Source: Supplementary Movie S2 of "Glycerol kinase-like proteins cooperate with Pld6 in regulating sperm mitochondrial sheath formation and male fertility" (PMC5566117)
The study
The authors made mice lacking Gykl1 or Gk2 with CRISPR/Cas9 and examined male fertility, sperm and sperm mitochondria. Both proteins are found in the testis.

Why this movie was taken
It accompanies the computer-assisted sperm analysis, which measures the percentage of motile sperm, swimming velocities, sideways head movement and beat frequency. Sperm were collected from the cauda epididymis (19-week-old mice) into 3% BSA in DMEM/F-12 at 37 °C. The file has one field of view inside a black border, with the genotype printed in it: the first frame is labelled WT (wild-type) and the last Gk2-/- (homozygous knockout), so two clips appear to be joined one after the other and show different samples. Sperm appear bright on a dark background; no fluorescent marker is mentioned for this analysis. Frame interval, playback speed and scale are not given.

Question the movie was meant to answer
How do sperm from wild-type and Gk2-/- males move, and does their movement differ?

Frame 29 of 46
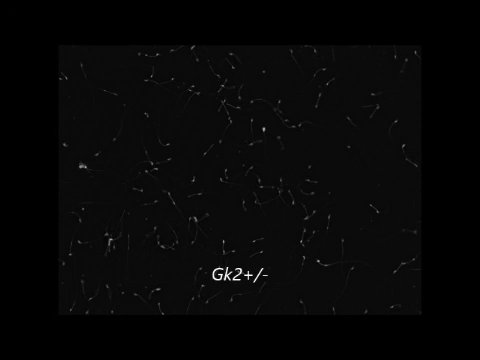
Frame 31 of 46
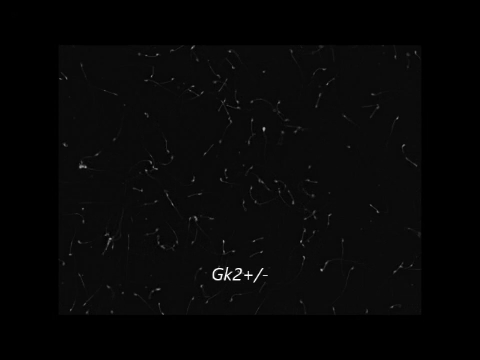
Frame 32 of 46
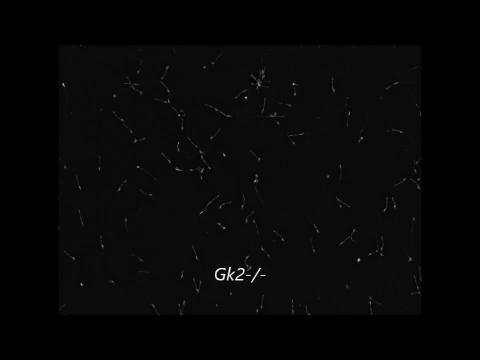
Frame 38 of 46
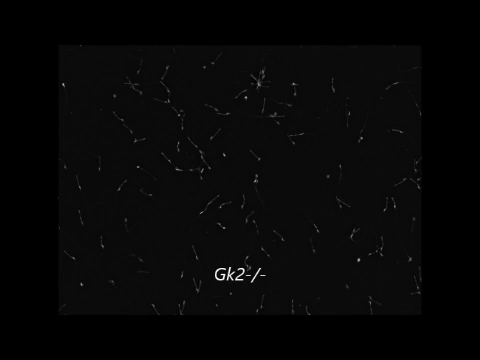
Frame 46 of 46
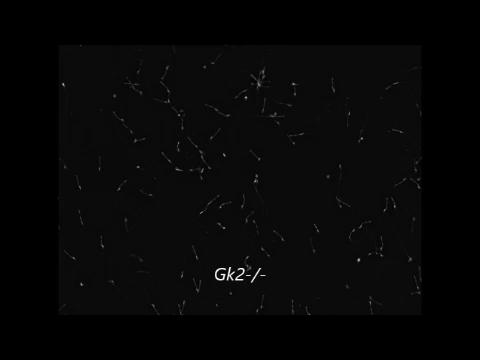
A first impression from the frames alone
A rare Gk2-null sperm travels, apparently midpiece-first with its head trailing. Seen: one sperm in an otherwise almost motionless field reverses its bend and advances about two head-plus-midpiece lengths; its brighter head seems to lie at the rear, with a faint line behind it. Known: other work reports Gk2-null tails bent near the annulus. Inference: a principal piece folded back along the midpiece would keep beating but direct its thrust the wrong way. Axoneme and ATP supply would then be adequate in this cell, and tail geometry would corrupt steering. The faint tail and crossing with a neighbour make head polarity only moderately certain.

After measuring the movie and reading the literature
One Gk2-null sperm travels with head trailing
The one sperm that clearly travels in the nearly still Gk2-null field goes midpiece-first with its head behind, but single wild-type and heterozygous sperm in the same file appear to do so too, and this way of swimming is already reported for sister-gene and other hairpin-tailed sperm.

What cannot be shown comes first. The fold in the tail is not visible, only one Gk2-null cell travels, and the control comparison went against specificity: one wild-type and one heterozygous cell in the same file also appear to move head-last.

The sighting itself is real. Of 111 bright peaks in the Gk2-null clip, an automatic tracker finds one travelling track, this cell. By hand reading it advances 25 pixels in 15 frames, about 2.2 head-plus-midpiece lengths, against zero field drift. Its bright end stays behind: all 14 steps point toward the dim end, and when the motionless C-shaped neighbour is subtracted, the bright rear peak stands clear in 13 of 15 frames.

Is the bright end the head? Most scorable control tracks say so: 14 of 17 wild-type and 7 of 9 heterozygous tracks have the body behind. The exceptions were viewed. Most are crossings or clumps, but two isolated cells look truly reversed. The first reader's contrast between null and normal sperm is therefore not established.

The likeliest cause is a hairpin tail whose principal piece pushes the fold forward. Bent sperm make up 96.9% of the Gk2-null population and 13.9% of heterozygotes, with a few percent in wild type, so occasional reversed cells in controls would not be surprising. Tomography shows a folded null flagellum, and an independent knockout bends near the annulus. But the faint trailing line is clear in only one frame, so the link from fold to direction is inference.

The reader also argued that axoneme and fuel are adequate and that geometry spoils steering. Neither was measured in this cell. Population ATP is raised, which fits; the source marks fragile axonemes at the Gk2-null fold, which does not. The path is nearly straight, so steering is untested.

The behaviour is known. The source says Gykl1-null sperm swam with heads backward, although I found no travelling Gykl1-null cell in Movie S1. A Gykl1 heterozygous pair, joined at the heads, does move midpieces-first. Odf4-null hairpin sperm mostly progress backward.

One possible difference remains. Odf4-null midpieces are immotile; here the body axis swings between 23 and 67 degrees. The swing is irregular and happens beside a neighbour, so passive deflection is equally open. Faster, sharper imaging of many motile null and control sperm, scoring direction against fold angle, would settle it.

Verdict: true sighting, probable but unproven hairpin mechanism, not shown to be special to Gk2 loss, and a single new example of a reported behaviour.

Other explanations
1. Bright end is not the head (swollen midpiece end or droplet), about 8%. For: fragmented midpieces; head only 1-3 px; some control tracks give the same score. Against: compact bright rear end in 13 of 15 frames after neighbour removal; clear control tracks are mostly body-behind.
2. Straight tail with reversed wave, about 6%. For: the leading arm bends. Against: nothing seen ahead of the arm, faint line behind the head; but the tail is near the noise, so this is weak.
3. Pushing or dragging by neighbours or flow, about 5%. For: it is beside the C-cell almost throughout and another tail flicks nearby. Against: no drift, and it passes beyond the neighbour.
4. Two cells swapped at the crossing, about 1%. Against: continuous leading arm and paired heads after frame 43.

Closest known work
Nearest: PMC5566117 (source, opened) - Gykl1-/- sperm swim heads backward; same phenomenon, sister gene; Gk2 direction not stated.
PMC9941515 (opened) - Odf4-/- hairpin sperm progress backward, midpiece immotile, principal piece beating. Same direction; our cell's midpiece bends, actively or passively.
PMC6473107 (opened) - independent Gk2 knockout, bent near the annulus, SEPT4 normal; no direction in passages read.
PMC5095606 (opened) - Slc22a14-null hairpins; no direction in passages read.
PMC10453820 (opened) - Ttc6-null hairpins swim in circles.
PMC8017931 (opened) - Armc12-null bent tails, poor progression; no direction in passages read.
PMC12467085 (opened) - GK2 review; nothing on direction in passages read.
Left as new: one Gk2-null example.

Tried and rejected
- Segmentation against a temporal percentile jumped to the neighbour after frame 43; the census track also jumped after frame 39. Replaced by hand reading and neighbour subtraction.
- Trailing-line ray scan negative in frames 32-37, so not used for polarity.
- My first control set was hand-chosen and all head-first; the unselected census plus viewing overturned the idea that head-last travel is absent from controls.
- A regular 4-5 frame beat is withdrawn: the expected maximum near frame 46 is missing.
- An earlier front/rear brightness statement is corrected: front peaks were separately detected only in frames 33, 43, 44 and 46 before subtraction.
- Gykl1-/- spots with high variance only wobble. Drift and splice excluded.
- Searches on distal midpiece reflex and SLO3/septin gave nothing closer.

